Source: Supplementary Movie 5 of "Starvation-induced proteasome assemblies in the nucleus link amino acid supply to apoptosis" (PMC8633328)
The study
The authors starve cultured mammalian cells of nutrients and ask how the proteasome, the cell's main protein-degrading machine, is distributed and organised, especially in the nucleus.

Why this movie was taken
It is one of several tests of how the proteasome's arrangement in starved cells responds to sudden physico-chemical changes. The cells are IMR90 primary human lung fibroblasts expressing PSMB4-GFP (green), a tagged subunit of the proteasome's catalytic particle. They were kept for 8 h in HBSS, a salt solution with glucose as the only nutrient, then imaged live in the presence of 10% 1,6-hexanediol, an aliphatic alcohol that disrupts weak hydrophobic interactions. There is a single panel. A red channel is also shown; the description of this movie does not say what it reports (a related movie from the same series uses propidium iodide, a DNA dye that enters cells when membranes are breached, but this is not confirmed here). The printed clock runs from 00:00 to 00:56 s, over 9 frames, so about 7 s apart. No scale bar is given.

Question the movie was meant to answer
Does the distribution of PSMB4-GFP in starved cells change in 1,6-hexanediol, and if so how, where and how soon?

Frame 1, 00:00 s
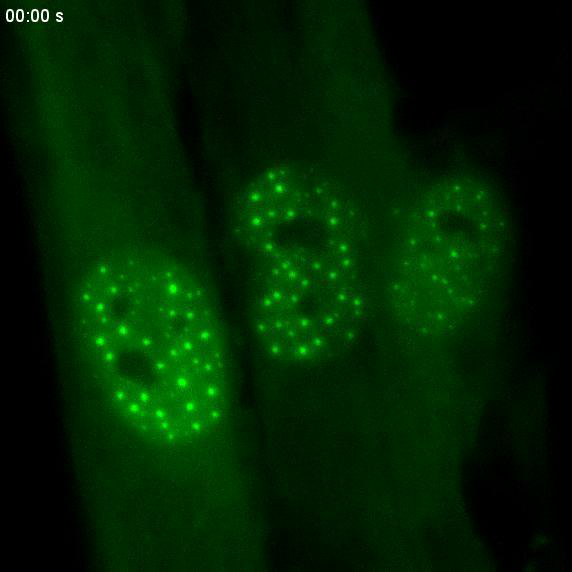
These starved lung fibroblasts hold much of their proteasome in the nucleus, where part of it is concentrated in discrete foci. PSMB4 is a β subunit of the 20S core, the barrel that cuts proteins into peptides; with regulatory caps such as 19S, the core degrades ubiquitinated proteins. In well-fed cells, proteasomes are usually spread through nucleoplasm and cytoplasm, so foci after 8 h without amino acids or serum probably reflect a starvation response, though no fed cell is shown here.

Each of the three nuclei contains dozens of compact, roundish PSMB4-GFP foci within a diffuse nucleoplasmic pool, and the two pools may exchange subunits. The large PSMB4-poor areas are probably nucleoli, which normally exclude proteasomes. The elongated cytoplasm carries only weak, diffuse signal. The right-hand nucleus has fainter, smaller foci, perhaps because that cell expresses less tagged subunit or lies slightly out of focus.

Hexanediol now tests what holds the foci together. If weak hydrophobic contacts do, PSMB4 should disperse into the nucleoplasm within seconds; foci that persist would point to sturdier bonds. Hexanediol also disturbs membranes and chromatin, so dispersal alone would not prove liquid-like condensation. At clock zero the foci are intact, and no signal is evident in the second channel.

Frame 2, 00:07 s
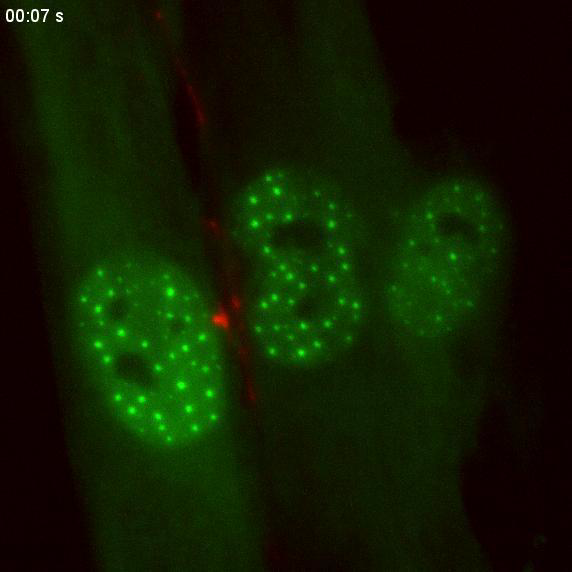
The proteasome foci hold together through the first 7 s: almost every PSMB4-GFP focus in the three nuclei can be matched to its earlier self, in the same arrangement around the probable nucleoli. In the left and middle nuclei they keep their strength, but in the right-hand nucleus the brighter foci have weakened by about a quarter, which a slight focus change or the start of loosening could cause. Either hexanediol has not yet reached an effective concentration in most nuclei, or the contacts holding the foci withstand this brief exposure; one interval cannot separate these.

Second-channel signal now marks thin strands and a brighter clump along the border between the left and middle cells, while the nuclei stay unlabelled. If this is propidium iodide, it is probably binding DNA-containing debris or material stuck to the cell surfaces, and these nuclei remain closed to it. The faint second-channel background is the same inside and outside the cells, so it is not dye entering them. Most simply, this channel was not recorded or shown at clock zero, so the sudden appearance of the strands does not time the arrival of dye or hexanediol.

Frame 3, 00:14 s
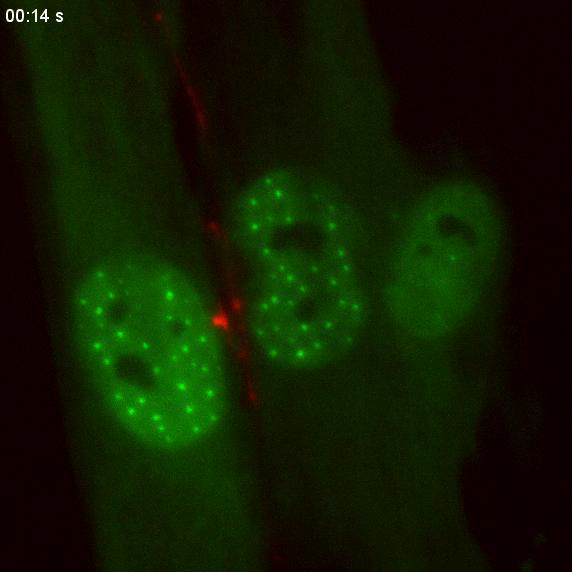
The proteasome foci are now dissolving, so weak contacts sensitive to hexanediol probably help hold them together. The right-hand nucleus has lost nearly all its foci within 7 s, leaving one clear faint focus in smooth nucleoplasmic PSMB4-GFP. Its probable nucleoli are still sharply outlined, so focus drift is an unlikely cause, and the slight weakening seen there at 7 s was probably the start of dissolution.

The left and middle nuclei keep most of their foci in place, but these are dimmer and the faintest are disappearing. The foci fade where they sit, without visible merging, while the surrounding nucleoplasm stays as bright or brightens slightly, which fits proteasomes being released rather than destroyed or bleached.

The right-hand cell may respond first because its foci were smaller and held less proteasome, or because hexanediol reached it sooner. The second-channel dye, if propidium iodide, still does not label any nucleus, so dissolution begins without detectable dye entry.

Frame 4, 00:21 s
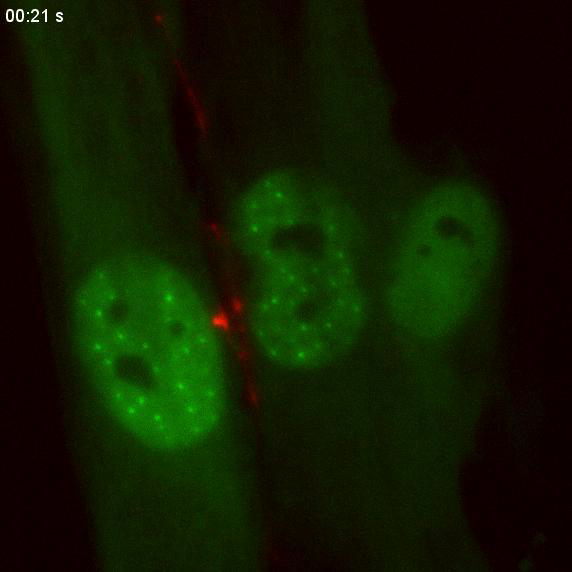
The left and middle nuclei are now following the right-hand one, whose last clear focus has gone, leaving its nucleoplasmic PSMB4-GFP smooth. In the other two, nearly every focus is dimmer than 7 s ago and many of the weaker ones have vanished; together they hold only about a quarter of the focal signal they had at 7 s. The survivors are mostly those that were brightest at 14 s, as expected if all foci are shedding proteasomes and those holding more take longer to empty. Focus size is probably not the whole reason the right-hand cell finished first, because its foci also faded more by 14 s than equally bright foci in its neighbours. Earlier hexanediol arrival or weaker contacts in that cell could add to it.

The foci still fade in place, without visible fusion, and the diffuse nuclear pool does not fall, so the proteasomes are probably dispersing into the nucleoplasm. No matching rise appears in the cytoplasm, which argues against bulk nuclear export. The probable nucleoli still exclude PSMB4, so the released proteasomes do not flood them, although the thin arm of the right-hand nucleus's larger nucleolus is beginning to pale. The second-channel signal remains confined to the cell border.

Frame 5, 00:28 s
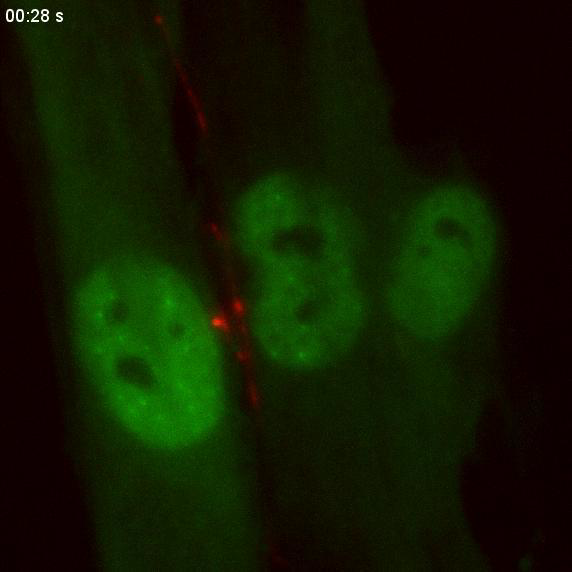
Dissolution is nearly complete in the left and middle nuclei: most proteasome foci visible 7 s ago have vanished, and the survivors are faint, some with blurred edges. About three quarters of the remaining focal signal went in this interval, proportionally the fastest loss yet in these two cells, although more was shed in absolute terms between 7 and 14 s. A rising hexanediol level inside the cells could explain the speed-up, and so could faster emptying as foci get smaller. The right-hand nucleus stays smooth, with no sign of foci re-forming.

The middle nucleus keeps only a few specks, including its brightest earlier focus near the lower edge, yet another bright focus in its upper lobe has gone. Several bright foci low in the left nucleus have faded too. Starting brightness therefore predicts survival well but with exceptions, so local composition or anchoring may also matter.

Nucleoplasmic PSMB4-GFP persists without a cytoplasmic rise, still favouring dispersal within the nucleus. The left cell's probable nucleoli remain sharply outlined, which argues against defocus as the cause of the loss. In the right-hand nucleus the larger one is shrinking toward a rounder body as its arm pales further, so hexanediol may be reshaping the nucleolus, or the cell may be settling to a different depth. No nucleus takes up second-channel signal, so detectable dye entry is not needed for focus loss.

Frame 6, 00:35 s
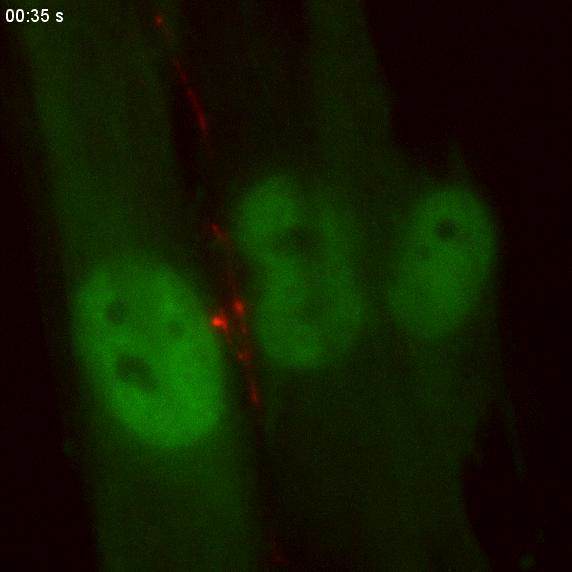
The last proteasome foci have all but disappeared: the left nucleus keeps only a faint smudge of PSMB4-GFP where a bright focus lay at 28 s, and the middle nucleus has lost its remaining specks. Nearly all the nuclear proteasome visible here is now in the diffuse pool, which stays bright with no clear cytoplasmic gain.

The cells themselves are also changing. In the right-hand nucleus the larger probable nucleolus has lost its arm and is now a small round body, the end point of a change under way since 21 s, while that nucleus has been shortening. Probable nucleoli in the middle nucleus are shallow and blurred, and the largest in the left nucleus is less dark. Thin spikes resembling retraction fibres stand out at the right-hand cell's edges, the lower one faintly traceable at 28 s, and small rounded swellings, probably membrane blebs, now show on the left cell's outer edge and between the left and middle cells. Hexanediol may be disturbing nucleoli, cortex and membrane, but a change of focal plane could contribute, since edge structures sharpen as nucleoli blur. The final specks may therefore be partly defocused, although the earlier dissolution does not depend on this frame.

The second channel still labels only the cell border, so these nuclei show no dye entry.

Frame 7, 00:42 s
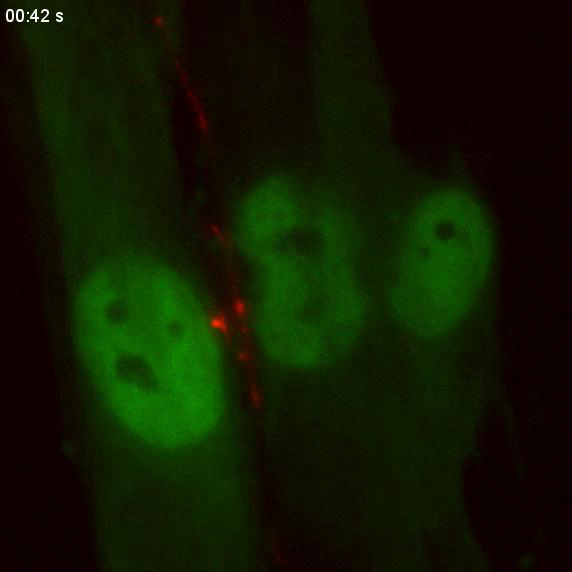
The proteasomes remain dispersed: no foci have returned in any nucleus, and the last smudge of PSMB4-GFP in the left nucleus has blended into its surroundings. Dissolution therefore appears complete within about 42 s of the clock's start, with no sign of reassembly while hexanediol is present.

The probable nucleoli help test this. Those in the left nucleus, and the small ones in the right, are better outlined than at 35 s, so part of the blurring then was a brief focus shift. Because foci are still missing in this sharper view, defocus cannot easily explain their loss. Focus does not explain everything, however: the right-hand nucleus's larger nucleolus stays small and round without its arm, and those in the middle nucleus recover only part of their earlier contrast. Hexanediol may be reshaping nucleoli or letting a little PSMB4 in, or rounding cells may be placing more nucleoplasm above and below them. The nucleoli still exclude most of the released proteasome, so nuclear compartments are not abolished generally.

The right-hand nucleus keeps contracting and its nucleoplasmic PSMB4-GFP brightens slightly, as expected if the same proteasomes occupy a smaller space. No cytoplasmic gain is seen, and the second channel still marks only the cell border, so neither gross nuclear leakage nor dye entry is evident.

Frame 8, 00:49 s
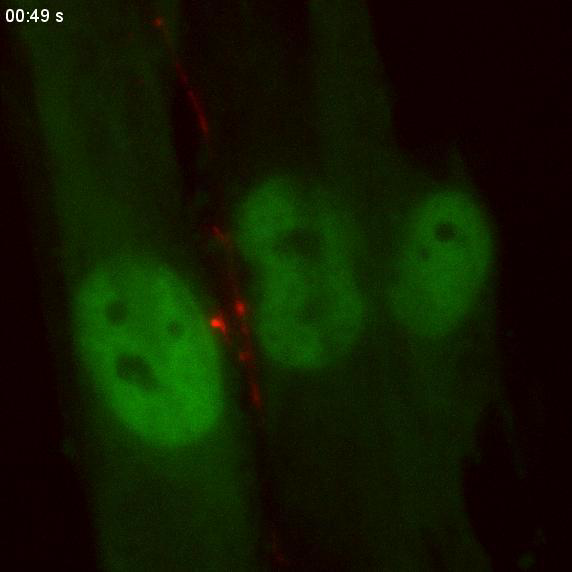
The proteasomes stay dispersed: PSMB4-GFP remains diffuse in all three nuclei, with no foci re-forming. The left and middle nuclei barely change over these 7 s, and the probable nucleoli keep their shapes, so this second comparably focused view strengthens the case that the foci really dissolved. The fast phase, which began between 7 and 14 s and was over by about 35 s, has given way to a plateau, as expected if hexanediol is still present and keeps the weak contacts from re-forming.

The right-hand nucleus continues to contract slightly while its diffuse PSMB4-GFP brightens a little, so its proteasomes are probably being concentrated in a shrinking nucleus without condensing again. The bleb-like swellings between the left and middle cells persist and look somewhat clearer, a hint that the cell surface is still responding after the foci have gone.

The remaining broad unevenness in the middle nucleus follows its lobes and probable nucleoli, so it probably reflects nuclear thickness and folding rather than leftover proteasome clusters. PSMB4 still shows no shift to the cytoplasm, and the second channel still marks only the cell border. Whether the foci could reassemble cannot be judged here, because hexanediol is not known to have been removed.

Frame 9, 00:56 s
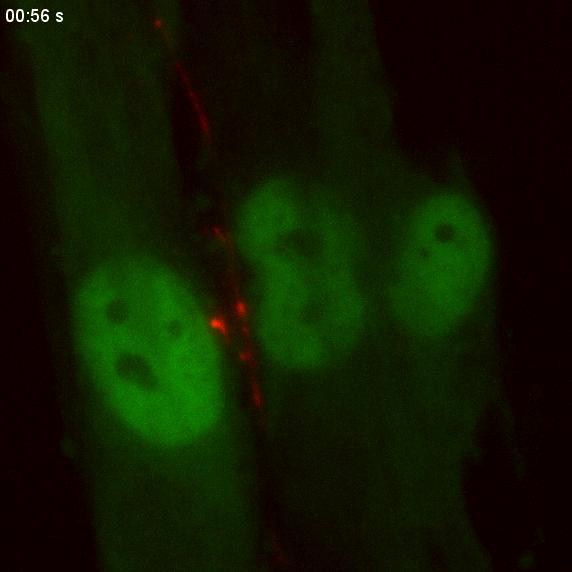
The proteasomes remain dispersed: PSMB4-GFP is still diffuse in all three nuclei, with no foci re-forming. The plateau has now lasted about 14 s, and the probable nucleoli keep their places and still exclude much of the PSMB4. Only the cell bodies keep changing: the right-hand nucleus contracts a little further, to about 14% less area than at 14 s, and the bleb-like swellings remain on and between the left and middle cells.

Over the whole movie, starvation-associated foci that survived the first 7 s dissolved in place, first in the right-hand nucleus and then in the other two, and were gone by about 42 s. The proteasomes appear to have stayed nuclear, with no cytoplasmic gain and no second-channel entry into nuclei. Weak, hexanediol-sensitive contacts therefore probably hold the foci together, although clusters too small to resolve could persist. The nuclear contraction, nucleolar rounding and swellings became clear only after most foci had faded, so they are unlikely to have started the dissolution, but they show that hexanediol probably acts on more than the foci. Without washout or an untreated control here, this movie cannot show reversibility, or exclude indirect effects of hexanediol on chromatin or membranes.

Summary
These lung fibroblasts, starved for 8 h, concentrate part of their nuclear proteasome into dozens of compact PSMB4-GFP foci, alongside a diffuse nucleoplasmic pool that is largely kept out of the probable nucleoli. Proteasomes may exchange between the two pools, though exchange was not measured. In 10% hexanediol nearly all foci are still present at 7 s, then dissolve where they sit. The right-hand nucleus has lost nearly all of them by 14 s. In the left and middle nuclei the focal signal falls to about 55% of its 7 s level at 14 s, 25% at 21 s and 6% at 28 s, and they are smooth by 42 s. They stay smooth to 56 s. As foci fade, the nucleoplasm between them holds steady or brightens slightly in all three nuclei, while the cytoplasm dims a little. Proteasomes are therefore probably released into the nucleoplasm, not destroyed or exported. The simplest explanation is that weak hydrophobic contacts hold them together and hexanediol outcompetes those contacts. No nucleus gains second-channel signal, so dissolution needs no detectable dye entry.

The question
Yes, the distribution changes: PSMB4-GFP goes from focal to diffuse, within the nuclei and within seconds. Comparing 7, 14 and 28 s shows the loss, and 42 to 56 s shows that it lasts. Sharp nucleoli at 14 s in the right-hand nucleus, and visible nucleoli in the left nucleus at 42 s, argue against defocus. The movie answers what, where and how soon clearly for these three cells, although the clock may not start exactly when hexanediol arrived, and the first frame is displayed differently from the rest. It answers why only partly. Sensitivity fits condensates held by weak contacts but does not prove a liquid state, and hexanediol at 5% or more also immobilises and condenses chromatin (PMC7898662, PMC8369800). There is no untreated control, washout or fed cell here. A companion movie of starvation alone shows such foci forming in an initially diffuse nucleus and lasting for hours, so they do not normally vanish within a minute.

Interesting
First, the right-hand nucleus clears well before its neighbours. Its foci are fainter, and brighter foci do last longer, but its foci also fade faster than equally bright ones next door. Size alone is therefore probably not enough; earlier hexanediol arrival or weaker contacts may add to it. The timing difference is certain, the cause is not. The cell with fainter foci also clears first in the companion hypotonic movie. Measuring focus size against lifetime in many cells under uniform perfusion would separate these.

Second, hexanediol seems to change the cells beyond the foci. In the right-hand nucleus the larger probable nucleolus loses its arm from 21 s and is small and round from 35 s onward. That nucleus loses about 14% of its area between 14 and 56 s while its diffuse PSMB4 brightens by about a tenth, which fits concentration in a shrinking nucleus. Retraction-like spikes and bleb-like swellings appear around 28 to 35 s. Nuclear shrinkage after hexanediol is known in mouse stem cells, after 10 min or more at a lower dose (PMC8369800). Confidence is moderate, because a drift in focal plane could contribute and only one nucleus contracts clearly. Z-stacks with nucleolar, actin and membrane markers would test it.

Third, starting brightness predicts how long a focus lasts, yet some bright foci vanish before dimmer ones, so foci may also differ in composition or anchoring. Confidence is high for the trend and low for the exceptions, given the 7 s interval. Faster imaging with ubiquitin, 19S and chromatin markers, over a hexanediol dose series, could show what stabilises the survivors.

